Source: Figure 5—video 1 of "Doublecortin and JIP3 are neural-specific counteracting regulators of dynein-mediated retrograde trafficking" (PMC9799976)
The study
The authors ask how the microtubule-binding protein doublecortin and the adaptor protein JIP3 affect the motor dynein, using mouse neurons and, as here, purified proteins under a TIRF microscope.

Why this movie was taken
It belongs to the tests of individual components, before the complete mixture with dynein's cofactor dynactin is studied. There are no cells. Microtubules are fixed to a coverslip; recombinant full-length human dynein (labelled with SNAP-TMR) and a mouse JIP3 fragment (amino acids 1–240, labelled with Halo-JF646) are in solution. The matching figure used 1 nM dynein and 10 nM JIP3, without mention of dynactin. The two greyscale panels appear to be two channels of the same field; they are not labelled, but the left is probably dynein and the right probably JIP3. Each spot is fluorescent protein near the glass. The methods give 200 ms per frame; the printed clock runs from 0 to 119 s. Scale bar 5 µm.

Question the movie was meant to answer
Does JIP3 associate with dynein on microtubules, and if so, where and for how long?

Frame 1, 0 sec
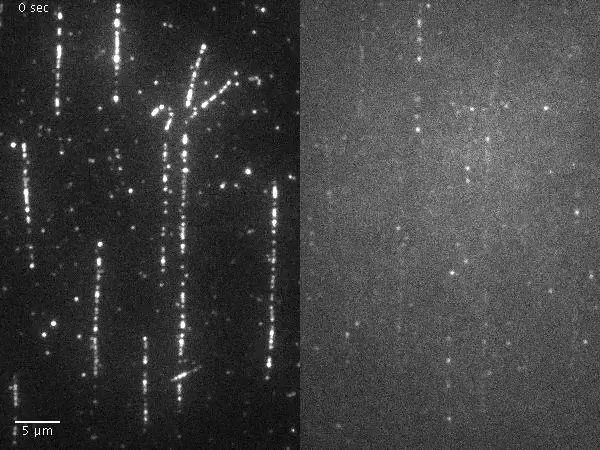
Purified dynein is being tested for whether it can hold JIP3 on microtubules fixed to glass. Dynein is a two-headed, ATP-driven motor that walks toward microtubule minus ends. In other work, mammalian dynein alone is largely autoinhibited and rarely walks far; dynactin plus an activating adaptor aligns its heads for sustained runs. JIP3's N-terminal region, kept in this fragment, contains an RH1 domain and coiled coil, and related adaptors contact dynein's light intermediate chain through such regions. With no dynactin mentioned, the experiment asks whether JIP3 and dynein associate without it, and whether that pairing lasts or moves.

At the start, dynein already decorates the microtubules, its spots lining up in beaded rows that reveal the otherwise unseen filaments. The brightest beads probably contain several motors, while scattered spots between rows are probably stuck to glass. JIP3 is much sparser, despite its probable tenfold molar excess, so most of it is apparently not held at the surface. Some JIP3 spots fall in line with dynein-decorated microtubules, notably a short series on one filament, while others lie off them. The alignment fits recruitment by dynein, but JIP3 binding the microtubule directly remains possible, and one frame cannot show dwell time or movement.

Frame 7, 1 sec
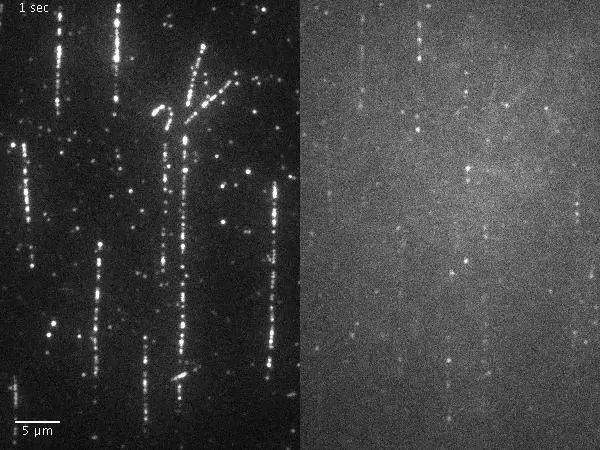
JIP3 exchanges at the surface within fractions of a second, while most dynein on the microtubules stays put. The beaded dynein rows keep nearly the same pattern, with no bead clearly walking along a filament. This fits static binding, probably by motors that are autoinhibited or tightly bound, although one second is too short to rule out slow movement.

JIP3 shows two behaviours. Many spots come and go between successive exposures, as expected for brief collisions or weak binding, though dye blinking could mimic this. Others hold position throughout: the series on one upper microtubule, and single spots further down that coincide with dynein beads. On the long filament at the edge of the field, a second JIP3 spot joins a persistent one and remains. Colocalised spots that persist together strengthen the case for JIP3 being held by immobile dynein, but some off-filament JIP3 spots persist too, so persistence alone does not prove dynein binding.

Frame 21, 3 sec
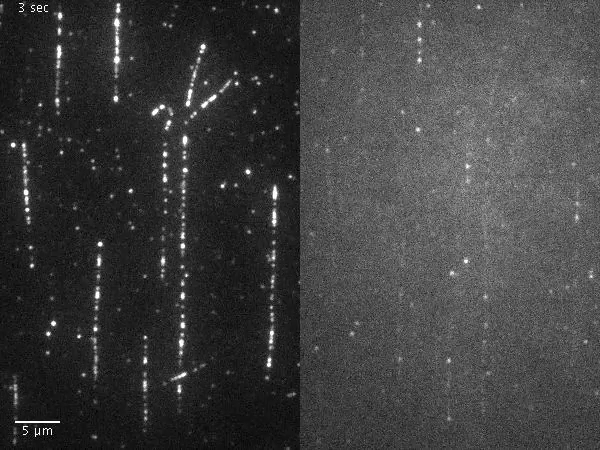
JIP3 keeps two kinds of contact with the surface: brief visits, and longer stays on microtubules whose dynein remains largely immobile. A bright JIP3 spot on one of the splayed filaments lasts less than about a second. By contrast, the series on the upper microtubule and the spots on the left member of the central pair are still present after two more seconds. One of the latter dims and recovers at the same place, which could reflect dye blinking or rebinding at an occupied site.

Some retained JIP3 spots, including the lower one on the edge filament, shift by only a few tenths of a micrometre. This could be local diffusion or exchange between neighbouring motors, and is too little to establish directed transport. Most dynein beads keep their positions, so sustained walking remains absent. However, one persistent JIP3 spot beyond the upper row's end has no obvious dynein partner, so direct microtubule or glass binding cannot be excluded.

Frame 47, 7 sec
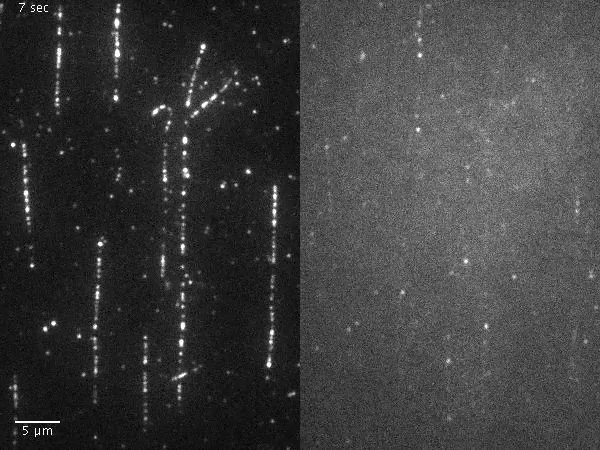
JIP3 and dynein now show a small shared movement along a microtubule, the best sign so far that they can be held in one assembly. On the upper microtubule, the lowest spot of the JIP3 series shifts by about half a micrometre, and the bright dynein bead matching it moves similarly to the new position. JIP3 steps back and forth before settling near there, which fits diffusion of weakly attached dynein better than ATP-driven walking. Dynein is therefore less strictly immobile than earlier notes implied, although most beads still move little.

Elsewhere JIP3 keeps turning over on dynein-rich sites. A spot brightens at a dynein bead on the long central microtubule around 6 s and remains, while one on its left neighbour fades around 5 s, through release, bleaching or blinking. Another on that neighbour flickers in place. The JIP3 spot beyond the upper row still lacks a clear dynein partner, so not every long stay requires visible dynein.

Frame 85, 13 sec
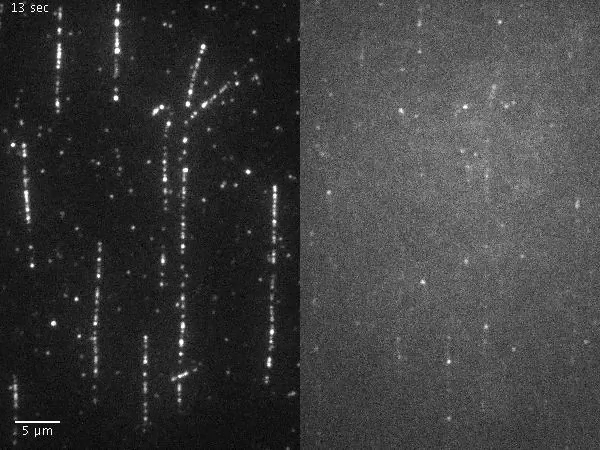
JIP3 and dynein now arrive and leave together, as a complex formed in solution would. Near the tip of the right splayed filament both appear at one point just after 7 s, and both are gone by 9 s. JIP3 also stays longer without being carried along. On the left central filament, the spot that dimmed around 5 s is bright again by 8 s and still present at 13 s, so the dimming was probably blinking or quick rebinding. Another appears on the hooked filament between 9 and 10 s, remains, then shifts by about half a micrometre, as local diffusion or exchange would. Around 12 s the JIP3 spots lining both central filaments are a mix: some last a second or two, while others have been there for many seconds.

Dynein also turns over: the bright bead ending a lower filament drops abruptly in brightness around 10 s, probably as part of a cluster releases or bleaches. No dynein makes a clear directed run, as expected without dynactin; in other work most single human dyneins on microtubules were static or diffused back and forth, and about 1% moved only toward the minus end (PMC4158905).

The long-lived JIP3 spot beyond the upper row dims sharply near 10.5 s without vanishing, as if one of several dyes bleached. No dynein is seen at that spot, so JIP3 is probably stuck to the glass there, although direct microtubule binding is not excluded.

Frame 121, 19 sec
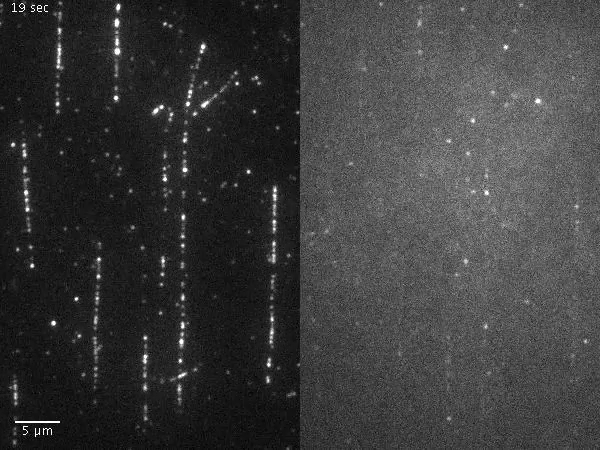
JIP3 now stays at several dynein sites for seconds, still without transport. On the left central filament, one JIP3 spot sits near a dynein bead from about 14 s to 19 s, briefly looking elongated as if a second molecule bound alongside. Another arrives near the filament's upper end by 15 s and remains, and a lower one is present throughout. None makes steady progress, so the dynein holding them, if dynein is the tether, is probably bound but not walking.

JIP3 on the hooked filament disappears between 18 and 19 s while dynein there stays bright. This fits JIP3 letting go of a motor that remains bound, though bleaching or blinking is possible.

Dynein thins on parts of both central filaments, through release or bleaching. Many dense dynein rows carry little visible JIP3, suggesting that only a minority of motors hold it at once. A bright JIP3 spot away from any clear dynein row, present at 18 and 19 s, shows that non-dynein binding persists.

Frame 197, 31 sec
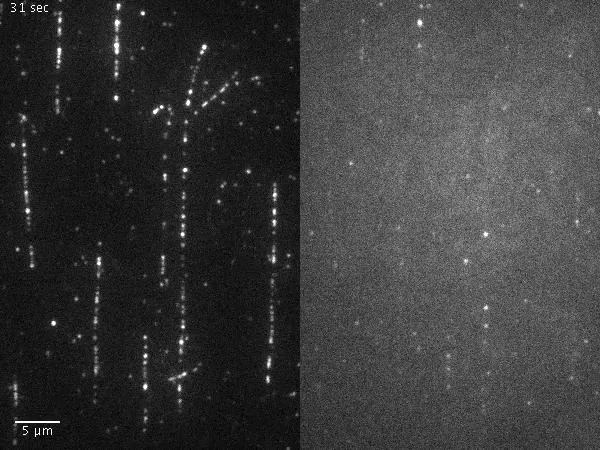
JIP3 and dynein now land as one unit and move together, the strongest evidence so far that JIP3 can ride in a complex with the motor. On the far upper-left filament both brighten at the same point just before 23 s, shift about 1 µm along the filament within about a second, sit there for several seconds, and by 31 s have gone most of the way back. Because the complex reverses, it is probably diffusing rather than walking. On the upper microtubule, the lowest JIP3 spot and its bright dynein bead shift together by about 0.9 µm between 22 and 25 s, then stay put; that short, halting step also suits weak attachment better than processive stepping.

On the long central filament, one JIP3 spot holds its place, apart from brief dimming, while another, seen from just after 20 s, creeps about 0.8 µm toward it, mostly after 27 s. No dynein bead visibly makes that move with it, so sliding along the lattice, passing between motors or riding an unlabelled motor all remain possible. Higher up the same filament, JIP3 and a new dynein bead appear together just before 31 s.

Binding remains reversible: JIP3 leaves the tip of a splayed filament by 21 s while dynein stays. On the upper left central filament JIP3 and dynein both dim, through release or bleaching. The bright off-row JIP3 spot dims, recovers at the same site, then vanishes, so blinking probably shortens some apparent stays.

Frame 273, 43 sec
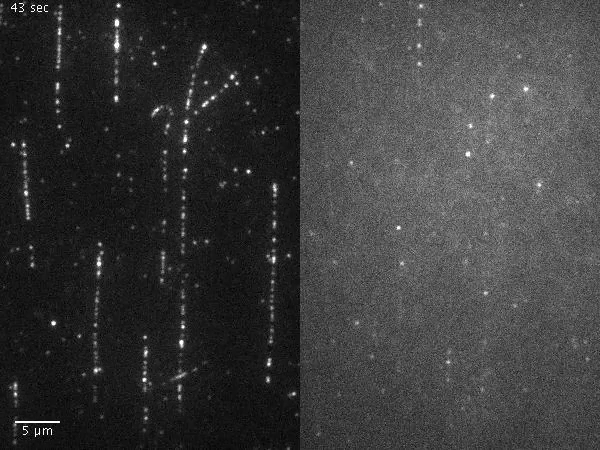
JIP3 is recruited to several dynein-rich filaments at nearly the same time, while a few older sites keep theirs. At 43 s bright JIP3 spots sit on both splayed filaments and the upper left central one, each in line with dynein; those on the splayed filaments were absent two seconds earlier. Some recruits fade within two seconds. By contrast, a bead on the upper microtubule and a site low on the left central filament hold JIP3 throughout, through retention or repeated rebinding, without being carried away.

Dynein has partly refilled the upper left central stretch, so its earlier thinning was not permanent loss of binding sites. One JIP3 site there stays dimly occupied until about 42 s; a brighter spot then appears about 0.3 µm away at 43 s, probably a new arrival.

On the long central filament, one JIP3 spot jumps about 1 µm at 35 s, within an exposure or two, then shifts only about 0.5 µm over the next eight seconds. So uneven a movement suits replacement by another molecule or diffusion better than steady walking, and no dynein bead makes the jump.

Dynein is not needed for every stay: JIP3 beyond the lower-left row flickers at one place from 31 s and is bright from about 40 s without a visible partner.

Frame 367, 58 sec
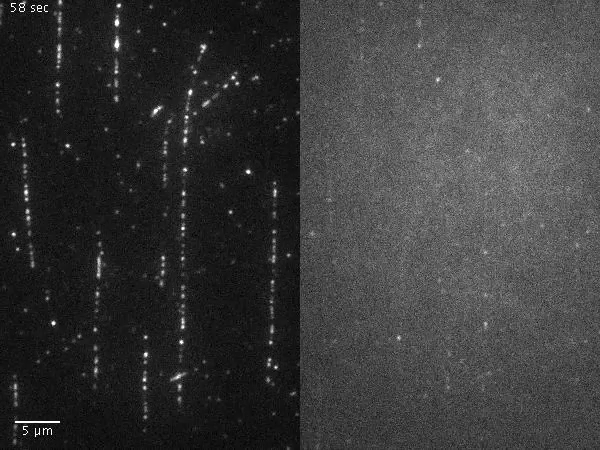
JIP3 keeps binding dynein-rich microtubules in short, repeated visits, and the cluster of recruits seen at 43 s disperses rather than being carried away. Most of those spots are gone by 46 s while dynein still decorates their filaments. At about 53 s several JIP3 spots line up on the long central filament; one, at a bright dynein bead, stays in place until 56 s and is gone by 58 s. On its left neighbour, a site occupied at 43 s is dark at 46 s, faint at 53 s and bright at 56 s, which suggests rebinding at a dynein-bearing site, or blinking.

One long stay now ends. The site low on the left central filament, holding JIP3 since the first frame, fades out around 55 s without having moved, after dynein there had itself grown dimmer. Some 55 s at one point, by one molecule, several in turn or several at once, shows that binding is not always brief.

Dynein rearranges locally without clear directed runs. It fills a gap in the far-left row, and the hook loses its arch while one end brightens, consistent with exchange or diffusion.

The JIP3 spot beyond the lower-left row is gone by 48 s. Dynein was never seen at that site while JIP3 was there, and one faint dynein spot nearby at 58 s is too fleeting to show that the microtubule reaches it; sticking to glass is likelier.

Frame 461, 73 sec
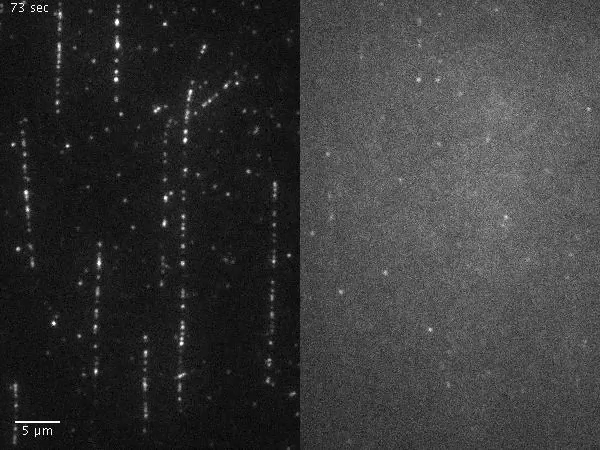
JIP3 and dynein land and leave as pairs, which is direct evidence that they can bind one another before reaching the microtubule. On the upper microtubule both appear at one point at about 61 s and both vanish at 65 s; at a second point, about 1 µm away, both appear at 70 s and vanish just before 74 s. Neither pair is transported. A third pair appears off the tip of a splayed filament from about 61 to 62 s, apparently on glass, so a microtubule may not be needed for binding. Such matched comings and goings are hard to explain by chance or by JIP3 holding only the microtubule.

Elsewhere JIP3 visits are brief. On the long central filament, JIP3 flashes repeatedly at a bright dynein bead until 73 s, each flash lasting about a second or less, so this is probably rebinding or blinking rather than one long stay. Another JIP3 spot lower down is bright only around 71 s.

Dynein refills the gap in the left central filament, with little JIP3 on the new beads, so motor binding does not require JIP3. Conversely, one off-row JIP3 spot fades and returns at the same place without a visible dynein partner, probably blinking while stuck to glass.

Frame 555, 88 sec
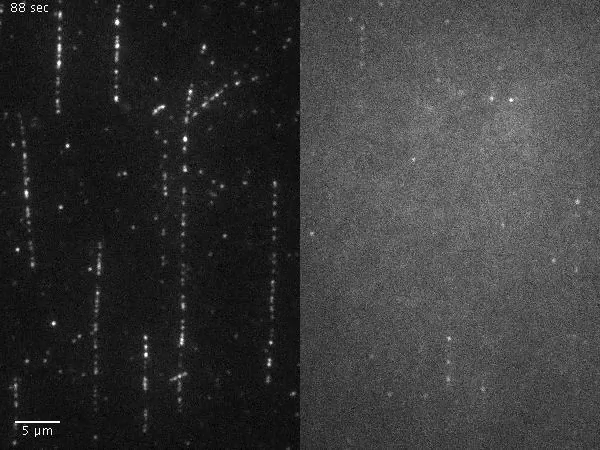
JIP3 and dynein arrive together on the far upper-left filament at about 79 s and stay at that point through 88 s, without transport. A second dynein brightening and a JIP3 spot appear there almost in the same exposure, as expected if the motor brings its partner. JIP3 looks bright at 81 s and fainter at 86–88 s because it flickers, not because it leaves for long.

Other sites hold JIP3 for seconds. On the short lower filament beside the long central one, one site keeps JIP3 from about 83 to 88 s, with others visited briefly. Near the top of the long central filament, a JIP3 spot present from about 84 s holds position to 88 s, as another lands on the adjoining splayed arm. A brighter one settles lower on the same filament from 86 s, between dynein beads rather than on one; a dim or bleached motor could hold it there, or the lattice itself. Further down, JIP3 appears at different places at 83 and 86 s; separate landings are more likely than walking.

Dynein thins again on the left central filament. JIP3 beside the upper microtubule persists or recurs at one site throughout, without a dynein row, so glass sticking can also produce long stays.

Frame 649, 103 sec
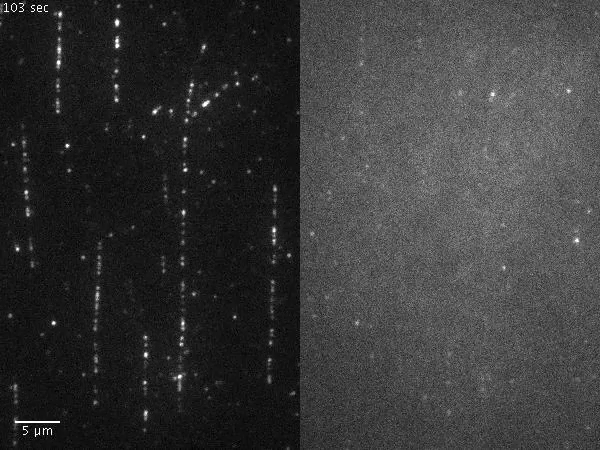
JIP3 keeps a fixed place on the right-edge filament for over 15 s, although the dynein beside it fades. One site holds JIP3 from 87 s through 103 s without progress, flickering at times; dynein is faint there at first and no bead remains at that point after about 100 s. A bleached or unlabelled motor could still be the tether, or JIP3 may hold the microtubule itself. About 4 µm away, JIP3 and dynein brighten together near 101.5 s, a separate joint landing. On the far upper-left filament, the pair that landed at 79 s is still in place at 103 s, with JIP3 now dimmer.

On the left splayed arm, JIP3 sits near one site at 88–91 s, lies about 0.8 µm away at 93 s and is missing at 96–98 s. This fits local diffusion or separate landings. A bright spot on the long central filament, present since 86 s, is gone by 93 s; most other visits to the central filaments end within about two seconds.

From about 97 s, JIP3 again occupies a bright dynein spot that has long been stuck to the glass, away from any visible row. This supports JIP3 binding dynein without a microtubule, though chance sticking remains possible.

Dynein redistributes independently: it leaves much of the left central filament and brightens on the right splayed arm without clear JIP3. No directed run is evident.

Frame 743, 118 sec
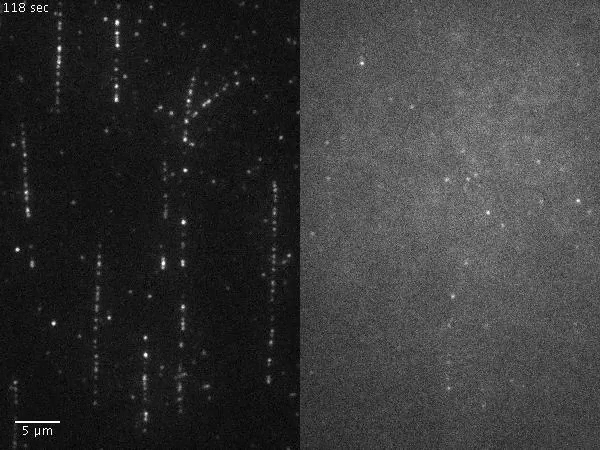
JIP3 and dynein again arrive together, while the longest late stay continues with little dynein beside it. On the far upper-left filament, dynein falls sharply at about 107 s and JIP3, already faint, is lost at about that time. Close to the same point both brighten again within an exposure or two, just after 113 s, and JIP3 holds there to 118 s. A complex leaving and another landing would explain this. On the right-edge filament, JIP3 flickers at its unchanged site from 103 s through 118 s, more than 30 s in all, yet no strong dynein bead lies there; an invisible motor or direct binding to the microtubule could hold it.

The lower spot on that filament, which landed near 101.5 s, sits still until about 107 s, then wanders over roughly 1.5 µm and reverses before it is lost near 114 s. Reversal fits diffusion, not walking.

Faint JIP3-channel signal also lines the short lower filament where dynein is dense. Signal this weak follows dynein brightness and is probably mostly spill-over from the dynein dye, so only the brighter spots count as binding. JIP3 has left the glass-stuck dynein by 106 s, although that dynein remains.

One JIP3 spot without a dynein partner also lasts throughout, so duration alone cannot prove dynein binding.

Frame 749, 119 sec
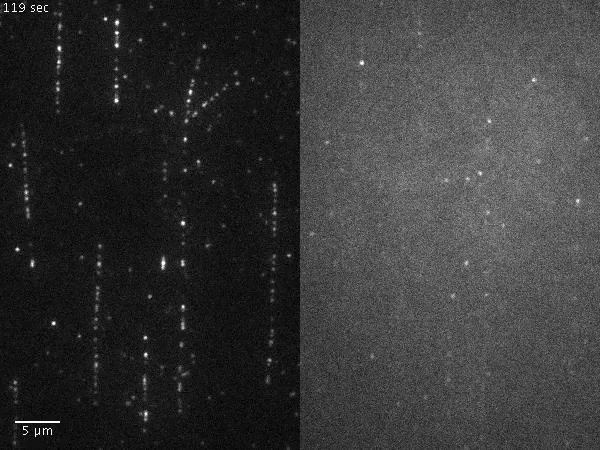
JIP3 ends the movie as it has behaved throughout, exchanging rapidly on dynein-bearing microtubules while a few molecules stay longer without transport. On the long central filament, several JIP3 spots line up at or near dynein beads, then most are gone within one or two exposures. One near the fork is replaced an exposure later by another about 2 µm away; that jump is far too fast for a walking dynein, so a separate landing is more likely.

JIP3 still holds its sites on the right-edge and far upper-left filaments, and brightens at an intense dynein patch on the left central filament. JIP3 also coincides with an isolated dynein spot on the glass, consistent with binding that may not need a microtubule.

Dynein spots extend along the left splayed arm, but their appearance between exposures does not show walking. Without dynactin, probably, JIP3 can associate with dynein but does not visibly activate sustained movement; direct binding of some JIP3 to microtubules or glass remains unresolved.

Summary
Purified dynein decorates fixed microtubules throughout. Most beads sit still and a minority diffuse back and forth over 1–2 µm; no sustained directed run is clear. This matches other work on human dynein without an activating adaptor, in which 42% of motors were static, 57% diffusive and about 1% moved only toward the minus end (PMC4158905). JIP3 meets these microtubules reversibly: about 70% of its visits last under 1 s and 80% under 2 s, but a tail lasts 10–60 s. The longest include a bead on the upper microtubule (about 0–60 s), a site low on the left central filament (0–55 s) and one on the right-edge filament (87–119 s), each through retention or serial rebinding.

Some JIP3 moves with dynein. The best matched pair, on the upper microtubule, first shifts about 0.3 µm one way, then about 1 µm back between 4 and 5 s and a further 0.9 µm at 22–25 s. Its dynein then stays to the end, while JIP3 is no longer clear on it by about 80 s. Another pair, on the far upper-left filament, lands just before 23 s, moves about 1 µm, and returns most of the way by 32 s. Reversals favour diffusion over motor stepping. Dynein signal on the microtubules falls by nearly half, through bleaching or release.

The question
The movie answers largely yes. JIP3 associates with dynein: the two arrive within about one exposure of each other (23, 61, 70, 79 and 113 s), sometimes leave together (65 and 74 s), and shift together at 4–5, 22–25 and 23–32 s. Among JIP3 visits lasting at least 1.5 s, 13% of arrivals on microtubules coincide with a dynein step, against 4% at random times. JIP3 lands about four times more densely on microtubules than on glass. Contacts occur along the filaments, with no obvious preference for ends. No clear sustained transport follows. In other work JIP3's first 185 residues drove long runs once dynactin and LIS1 were present (PMC7615804), so the lack of activation here probably reflects missing cofactors.

Three limits remain. Faint JIP3 signal along whole rows follows dynein at about a tenth of its brightness and is probably mostly spill-over. Some JIP3 stays without visible dynein, including one glass spot lasting all 119 s. Blinking, bleaching and rebinding blur dwell times. A dynein-free control and confirmed channel identities are needed.

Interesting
1. JIP3 and dynein land together, on microtubules and briefly on glass (61–62 s), so some complexes probably form in solution. A bright dynein stuck to the glass also carries JIP3 repeatedly. Moderate to high confidence; test by mass photometry and single-molecule pulldown without microtubules.

2. The long stay at the right edge (87–119 s) sits where the dynein bead fades by about 100 s, and a bright stay on the long central filament (86–93 s) lies between dynein beads. A dark motor could be the tether, or JIP3 may bind the lattice. Low to moderate confidence; repeat without dynein, and with a second dynein label.

3. JIP3 landings on microtubules stay roughly steady (about 90–120 per 20 s) while dynein signal nearly halves. Dynein may mostly be bleaching rather than leaving, or some landings may not need it. Low confidence; titrate dynein and vary laser power.

